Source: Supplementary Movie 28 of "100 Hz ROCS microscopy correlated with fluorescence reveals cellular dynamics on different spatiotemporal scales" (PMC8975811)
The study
The authors combine fluorescence with rotating coherent scattering (ROCS) microscopy, a fast label-free method using laser light scattered by cell structures, and try it on several kinds of living cells.

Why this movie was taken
It belongs to the part on LecA, a lectin protein of the bacterium Pseudomonas aeruginosa that binds the glycolipid Gb3 on host cells. Living H1299 human lung carcinoma cells were given Cy5-labelled LecA (5 µg/ml in the methods); the text puts these recordings about 20 min after addition. Single overlay panel. Gray: TIR-ROCS scattering signal, logarithmic intensity, 10 ms integration, recorded at 100 Hz, not specific to any one molecule. Orange (dark red to yellow-white with rising brightness): LecA-Cy5 in TIR fluorescence, 50 ms exposure, only 2 Hz, so it updates less often than the gray. Both show mainly the region close to the coverslip. Whether the fluorescence here is bleach-corrected is not stated. Printed clock 0.00 to 39.90 s, 400 frames, so about 0.1 s per frame. Scale bar 5 µm.

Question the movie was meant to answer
How do the LecA clusters behave over time, and how does this compare with what happens in the cell periphery seen by ROCS?

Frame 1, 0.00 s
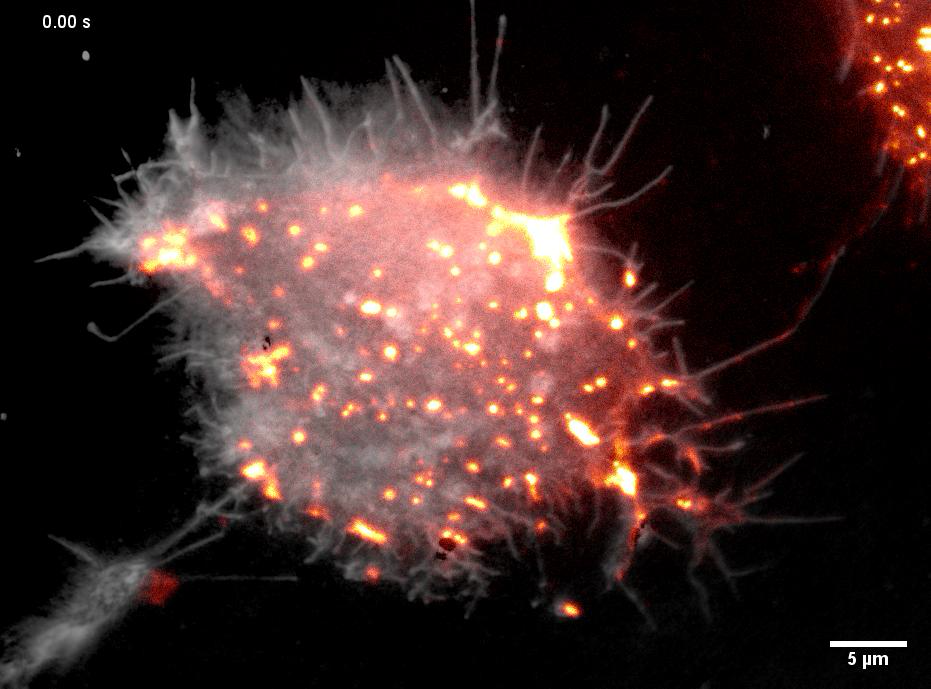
This H1299 lung carcinoma cell is meeting LecA, a four-subunit lectin from *Pseudomonas aeruginosa* whose several binding sites can crosslink the glycolipid Gb3 in the outer leaflet of the plasma membrane. In other work, such crosslinking gathers Gb3 into domains, bends the membrane inward and promotes uptake, which may help the bacterium enter cells. Around its edge the cell carries filopodia, normally built on bundled actin that polymerises at the tip and flows rearward, alongside retraction fibres that look similar. Scattering reports these structures without molecular specificity, so the movie can ask whether LecA clusters move with the restless periphery or on their own timescale.

About 20 min after addition, LecA is already strongly clustered: many separate puncta dot the cell's underside over a weaker diffuse signal, with larger accumulations near the margins. The puncta could be surface domains, invaginations or endosomes just above the membrane; one frame cannot tell. Many filopodia carry little LecA, but several on the side with the branched protrusions are labelled, as is a long thin strand running toward a heavily labelled neighbour. Another neighbour shows only a local LecA patch, perhaps because it exposes less Gb3 or received less lectin.

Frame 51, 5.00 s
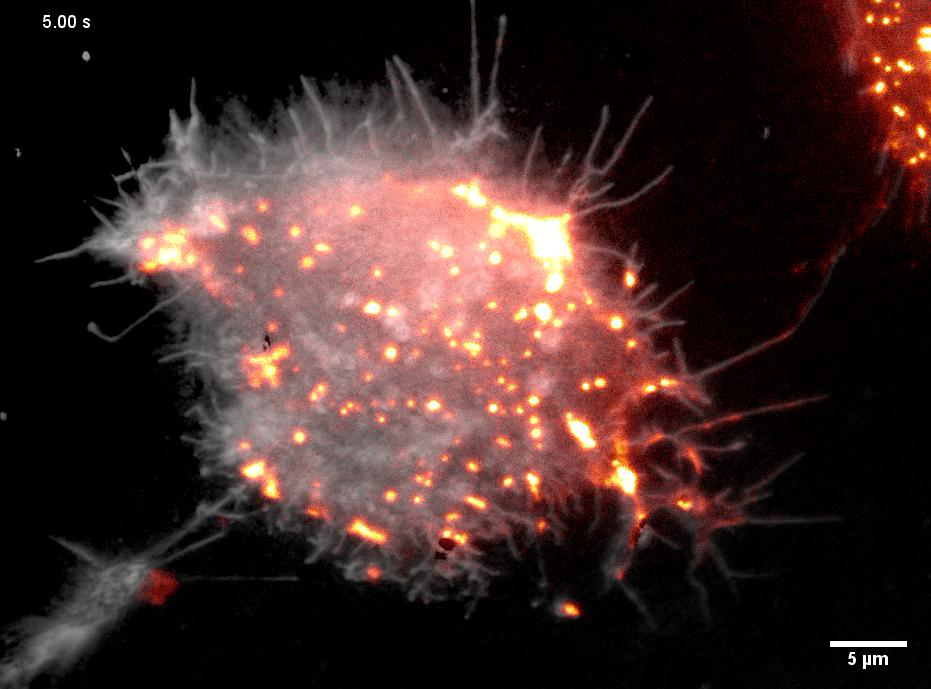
LecA clusters are nearly locked in place over these five seconds: the large marginal accumulations, the branched patch and most puncta on the underside keep their positions and shapes. Free lipid-bound lectin should spread over micrometres in this time, so these assemblies are probably large crosslinked Gb3 domains, or domains held by the cortex, the adhesion to the glass or tethered endosomes. No fusion or directed transport stands out.

One exception is a punctum in the central underside, which fades over a few seconds to a faint spot while shifting only slightly. Its neighbours stay bright, which argues against bleaching alone. It may be moving away from the coverslip, as an internalising carrier would, or tilting or dispersing.

The membrane veil between the filopodia is far more mobile. Part of its margin draws back by about a micrometre between roughly 2 and 3.5 s, while the stretch nearer the tapered end pushes out by a similar distance by about 4 s, all between long filopodia that hardly change length. Swings this quick suggest a thin, poorly attached sheet fluttering near the glass rather than steady actin-driven advance. The mottled texture of the interior also rearranges, so membrane and cytoplasm fluctuate around LecA clusters that barely follow.

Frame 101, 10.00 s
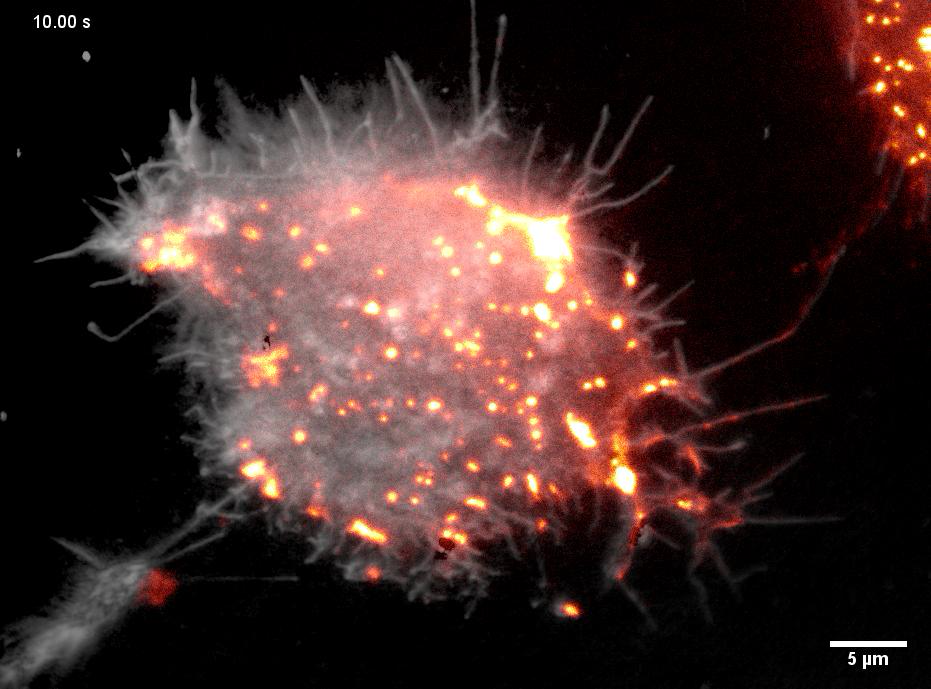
The veil between the filopodia goes on swinging, clearly faster than the cell's lectin. It first draws back, reaching its lowest margin at about 7.5 s, then a narrow part pushes outward by about 1.5 µm in some 2.5 s, forming a blunt peak beside a filopodium that hardly changes length. Behind the tip, part of this strip of sheet brightens in scattering as the margin advances, which fits a membrane tilting or ruffling into the illuminated layer near the glass, with local actin assembly as a possible contributor. The peak carries no obvious LecA, so the lectin does not appear to mark or drive this movement.

The large marginal accumulations and the branched patch stay in place. LecA strengthens modestly on the side with the branched protrusions, at the base of one long filopodium and along the curved margin between protrusions; local gathering or a small change in height could both do this. Several small puncta under the cell shift by only a few tenths of a micrometre, without a shared direction, which argues against drift or bulk flow. They look like domains or vesicles jostling within local confinement, though no uptake or fusion stands out.

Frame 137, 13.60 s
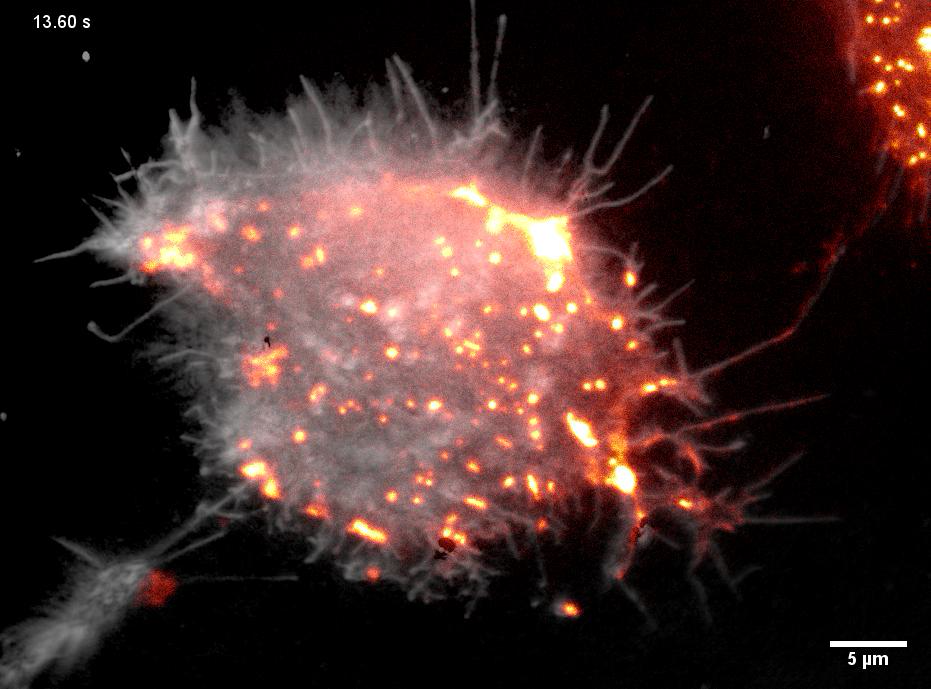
The membrane sheet between the filopodia takes back its recent advance. The peak beside the filopodium loses its height, mostly within the first two seconds, and a lower, ragged bulge remains farther along the edge. Out and back by about a micrometre within seconds is faster than lamellipodial actin usually grows and disassembles, so this weakens the idea of steady local growth. It favours a thin, poorly attached sheet that ruffles or tilts through the illuminated layer. The adjacent filopodia stay nearly the same length, probably because stiffer actin bundles or attachments hold them.

LecA does not follow this cycle: the large accumulations and the branched patch stay put. One small punctum in the underside shifts about half a micrometre toward a neighbour, and the pair changes orientation, but the two still look distinct, so this is an approach rather than demonstrated fusion. With nearby puncta almost stationary, the movement is local, perhaps a surface domain slipping within its confinement or a vesicle being pulled a short way.

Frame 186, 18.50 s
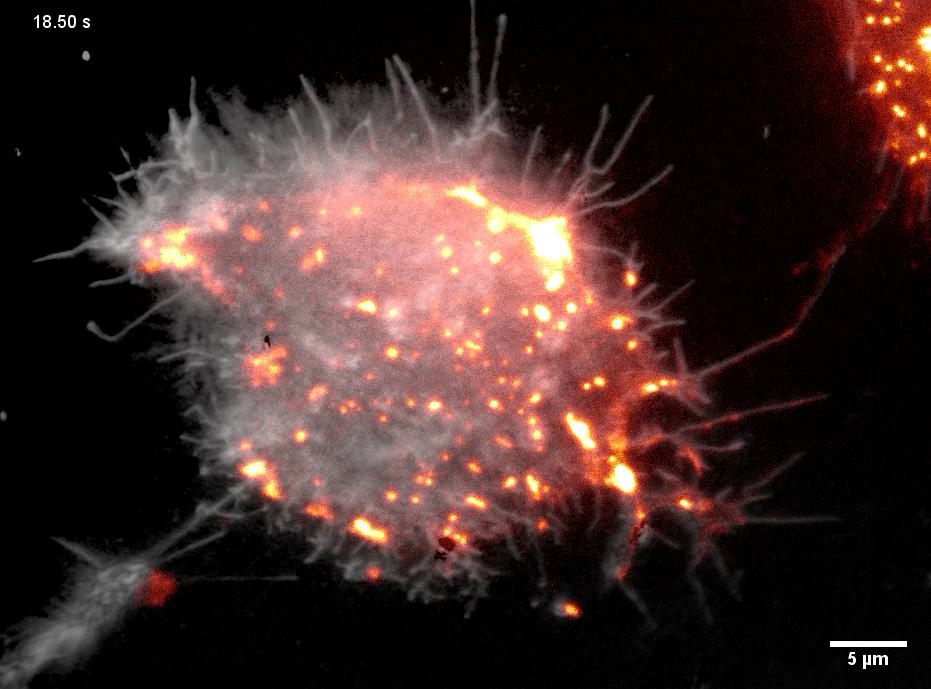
A side branch of a filopodium collapses on the side with the branched protrusions. It shortens from about 2 to 0.9 µm while bending toward its parent filopodium, its tip staying sharp for most of the way, so it is probably shrinking or folding onto the parent rather than lifting out of view. At up to about 0.3 µm per second this outpaces actin retrograde flow measured in filopodia of HeLa cells, 1-5 µm per minute [PMC2518865], which suggests loss of attachment or bundle stiffness, with rearward flow as at most a contributor. The branch carries little LecA.

The membrane veil makes two more short excursions, near 16 s and again from about 17.8 s, dipping between them. They overlap the stretch that peaked at 10 s and extend toward the tapered end, while the filopodia beside them barely change length. Repeated swings over one stretch fit a loosely attached sheet ruffling between stiffer supports.

LecA remains on a slower timescale: the large accumulations and the branched patch keep their places. One member of a closely spaced pair near the branched protrusions dims by the end while its partner stays bright, which argues against uniform bleaching. Probably that cluster moved slightly away from the coverslip or lost lectin; neither uptake nor fusion is demonstrated.

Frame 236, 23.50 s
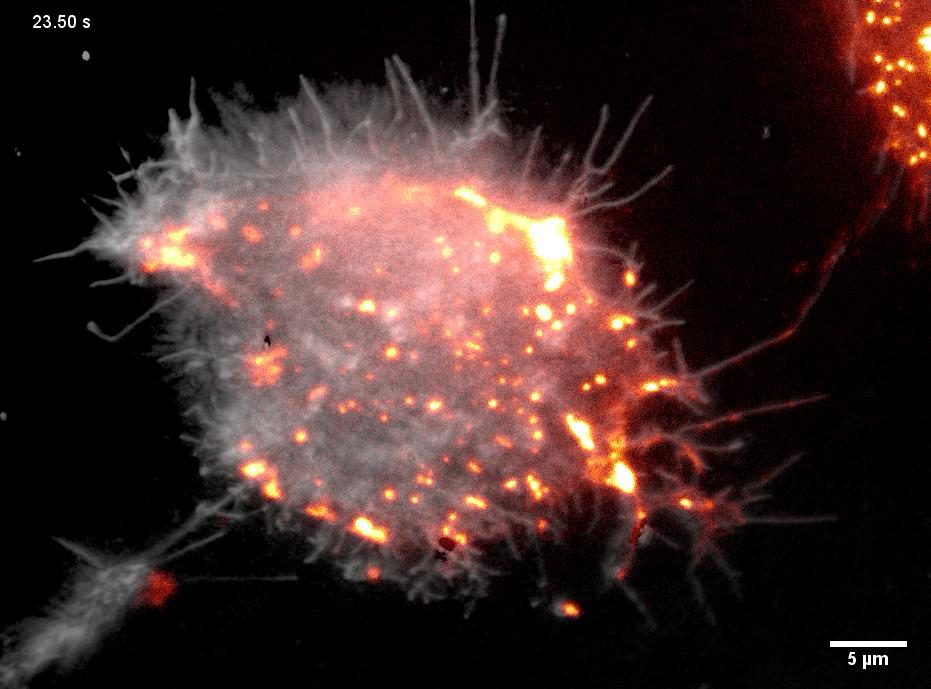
The membrane veil keeps fluttering. The bulge near the tapered end stays out until about 20 s, sinks back over the next two seconds, then shoots out again by about a micrometre at 23-23.5 s, while the neighbouring filopodia keep their length. A sheet that returns to the same stretch so quickly has probably gained no lasting support from actin or from contact with the glass. The collapsed side branch beside the branched protrusions remains a short stub.

One small LecA cluster travels. Under the cell, just inside the margin bearing the veil, a faint punctum brightens, then steps inward at successive LecA updates, covering about 0.7 µm in roughly 3 s before it dims near 22.5 s; its brighter neighbour hardly moves. This short directed run, about 0.2 µm per second, is unlike the uncoordinated jostling elsewhere. A vesicle pulled along the cytoskeleton or a surface domain dragged by the cortex could produce it, and the later dimming might be departure from the illuminated layer, so uptake is possible but not shown. The large marginal accumulations stay fixed, consistent with stable Gb3-LecA assemblies or tethered compartments, while the branched patch slowly fades.

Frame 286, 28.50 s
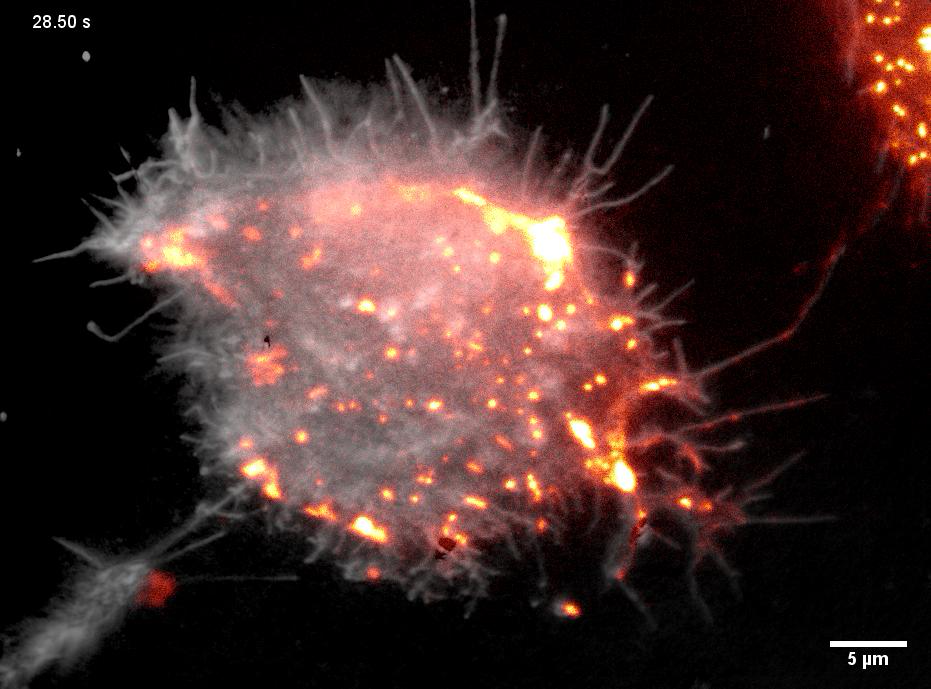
The veil now withdraws: after standing well out until about 24 s, its margin falls back by up to roughly 2 µm near the tapered end by 27.5 s, the deepest retreat of this stretch so far, while the filopodia keep their length. The underlying sheet is probably bending away from the glass as well as drawing in.

On the side with the branched protrusions, LecA strengthens along a curved band that runs from the main accumulation to the filopodium base above it. This band was already faintly present, and its outer border stays within about 0.1 µm of its place, so the lectin is filling in along a stationary margin rather than being carried by a retracting one. Scattering from the same strip hardly changes, which favours local gathering of LecA-bound Gb3 over tilting, although it cannot exclude a small approach to the glass. Just inside the main accumulation, the diffuse LecA patch breaks into separate spots, perhaps as lectin-bound lipid condenses into smaller domains.

Elsewhere the largest accumulations stay fixed, and small puncta shift by only a few tenths of a micrometre. Such short, uncoordinated steps still fit confined domains or tethered vesicles; no uptake or fusion is evident.

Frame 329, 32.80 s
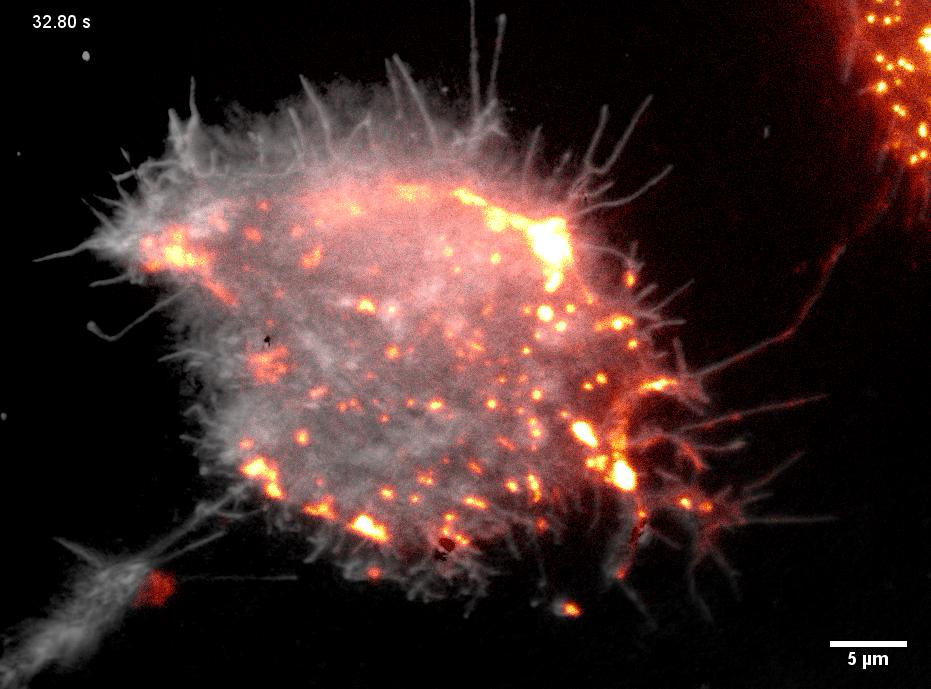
LecA keeps building along the curved band beside the branched protrusions, which brightens slowly without shifting its border. Gathering of lectin along a stable margin remains the simplest reading. Just inside it, an elongated LecA cluster becomes more compact and shifts slightly, leaving a small separate spot near its former inner end. A crosslinked domain may be rounding up or being tugged by the cortex, although two neighbouring objects separating would look the same. At the margin below the largest accumulation, LecA also extends inward from a marginal cluster as a short strand ending in a spot, so slow growth is not confined to the band.

The veil stays mostly withdrawn. It makes one partial rise near 30.5 s and sinks again, while the filopodia keep their length and the scattering texture of the underside goes on rearranging around nearly stationary LecA puncta. Several puncta in the central underside weaken slightly in place while LecA near the margins strengthens, so uniform bleaching alone cannot explain the pattern; height, redistribution or uneven illumination may contribute. None shows a track or a loss that would demonstrate uptake.

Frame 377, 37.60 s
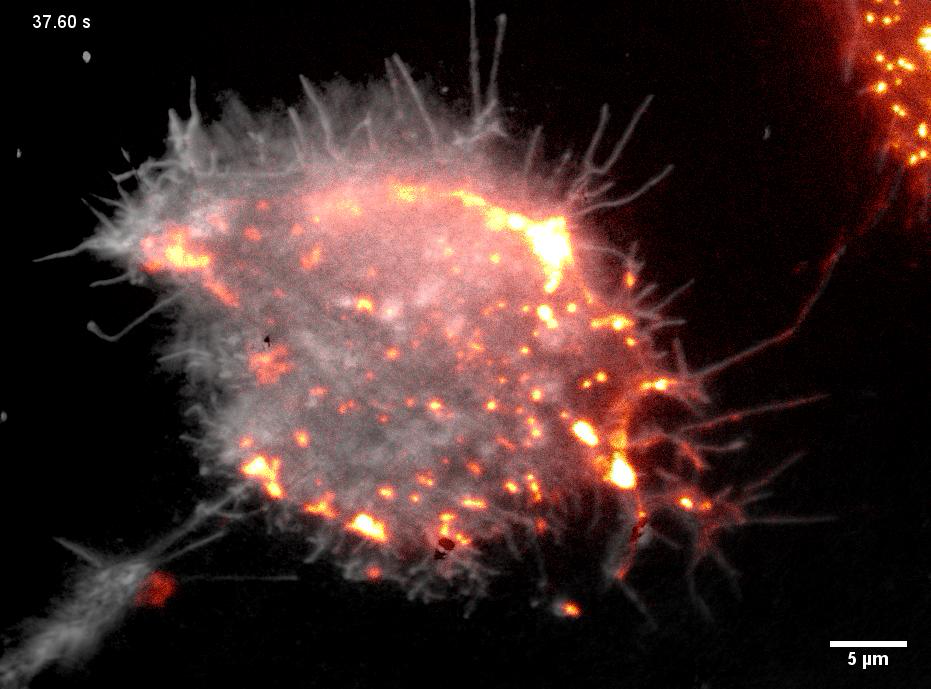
The membrane veil near the tapered end swings out again. After a smaller rise at about 34 s and a dip, its margin reaches more than a micrometre beyond its low position at about 36 s, then partly sinks, ending as uneven lobes separated by a darker cleft. The filopodia beside it keep their length, as expected for a loosely attached sheet flexing between stiffer supports, with local actin assembly a possible contributor. It carries no distinct LecA clusters.

LecA clusters make local moves. Below the largest accumulation, a small punctum approaches a larger, nearly stationary one, their spacing falling from about 1.3 to 0.7 µm, so the two look joined; contact or overlap is as likely as fusion at this resolution. The movement could be a domain drifting into contact or a vesicle being pulled a short way. On the side with the branched protrusions, the curved band continues to brighten and its bright outer end separates into spots. The spots just inside the lower accumulation fade between about 34 and 36 s, while a small punctum at its upper end becomes continuous with it. Lectin may be joining the larger assembly or leaving the illuminated layer; neither fusion nor uptake is established.

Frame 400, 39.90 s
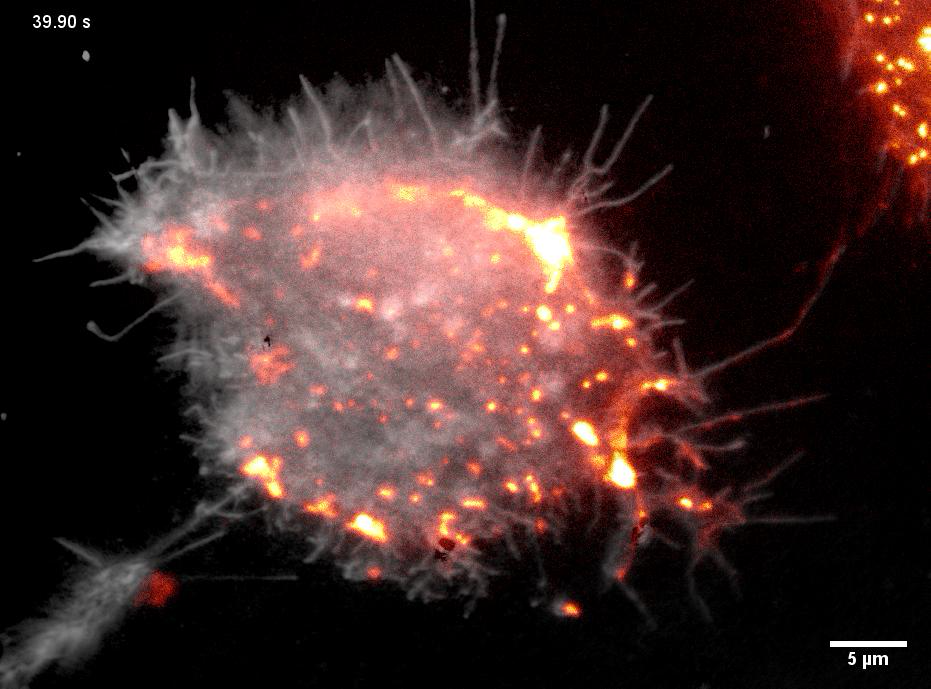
Two LecA clusters below the largest accumulation separate slightly again: the punctum that had approached its larger neighbour sits about 0.9 µm away, compared with 0.7 µm at 37.6 s. Their joined look was therefore more likely contact or optical overlap than lasting fusion, as expected for domains or vesicles jostling in local confinement. At the end of the diffuse LecA region toward the tapered side, a small spot brightens in the last LecA update. It lies close to where a punctum stepped inward and dimmed near 22 s, so the same object may have come back toward the glass, although a different cluster or freshly concentrated lectin would look alike. The large accumulations and the curved band stay put.

The veil keeps its uneven lobes with smaller changes at its margin, and the filopodia beside it hold their length. Over 40 s this sheet repeatedly swung by a micrometre or more within seconds, and one filopodial side branch collapsed, while most LecA clusters stayed fixed or took short local steps. Their motion was largely uncoupled from the veil; the curved band strengthened in place rather than following a moving edge. No uptake was demonstrated.

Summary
LecA crosslinks Gb3 in the outer membrane leaflet; other work links this to membrane invagination and bacterial uptake [PMC8350385]. By 0 s, about 20 min after addition, this H1299 cell carried many LecA puncta and larger marginal accumulations. Its thin membrane veil fluttered throughout: the margin advanced and withdrew by a micrometre or more within seconds, with prominent peaks near 4, 10.5, 16, 18-20, 23.5 and 36 s and deep retreats near 7.5 and 27.5-30 s. Neighbouring filopodia barely changed length, so the sheet was probably ruffling or tilting between stiffer supports. Beside the branched protrusions, one filopodial side branch shortened from about 2.7 to 0.9 µm between 8 and 19 s.

Most LecA puncta stayed put or took short, uncoordinated steps: long-lived bright ones moved a median of about 0.24 µm over 40 s. One faint punctum stepped about 0.7 µm inward at 18.5-22 s, others dimmed, and two touched near 37.6 s and partly separated. LecA slowly strengthened along the inner border of the veil and along a curved band beside the branched protrusions. No uptake was demonstrated.

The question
The movie answers this partly. LecA clusters mostly hold position and change over tens of seconds, through submicrometre steps, dimming and gradual reshaping, whereas the veil changes within about a second. The frames at 7.5, 10.5 and 13.6 s show this contrast best. No clear coupling appears: the curved band brightens without its border moving, and the labelled regions do not follow the veil's swings. The authors' caption describes actin dynamics, transport and endocytosis; the inward-stepping punctum fits short transport and the fading puncta could fit endocytosis, but loss from a thin illuminated layer cannot separate uptake from dispersal. LecA refreshes only every 0.8 s here, so faster jitter is missed, and brightness mixes amount, height, bleaching and possible display scaling. One cell over 40 s cannot establish cluster fate or whether LecA alters the periphery, as there is no untreated control.

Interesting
First, LecA strengthens at the veil's inner border and in the curved band while many central puncta and the branched patch fade. Lectin-bound Gb3 might be gathering at the margin, or that membrane might be approaching the glass; nearly constant scattering from the same strips gives weak support to gathering. The neighbours also brighten, so continued binding, uneven illumination or a rescaled signal could contribute. The pattern is clear, the cause uncertain. Bleach-corrected TIRF with simultaneous epifluorescence, plus photobleaching recovery of the band, would help.

Second, the side branch collapsed at up to about 0.3 µm per second, faster than actin retrograde flow in HeLa filopodia, 1-5 µm per minute [PMC2518865]. It may have lost its attachment and folded onto its parent, rather than being drawn in by flow alone. Confidence is good for the shortening, low for the mechanism. An actin marker with a membrane dye, with and without LecA, would test it.

Third, the veil carries little LecA, although some filopodia and the long strand are labelled. Gb3 could be excluded from the sheet, or the sheet may lie too far from the glass for efficient excitation. Confidence is moderate for the difference, low for exclusion. A general membrane dye and monovalent Gb3 probe, imaged in three dimensions, would test this.

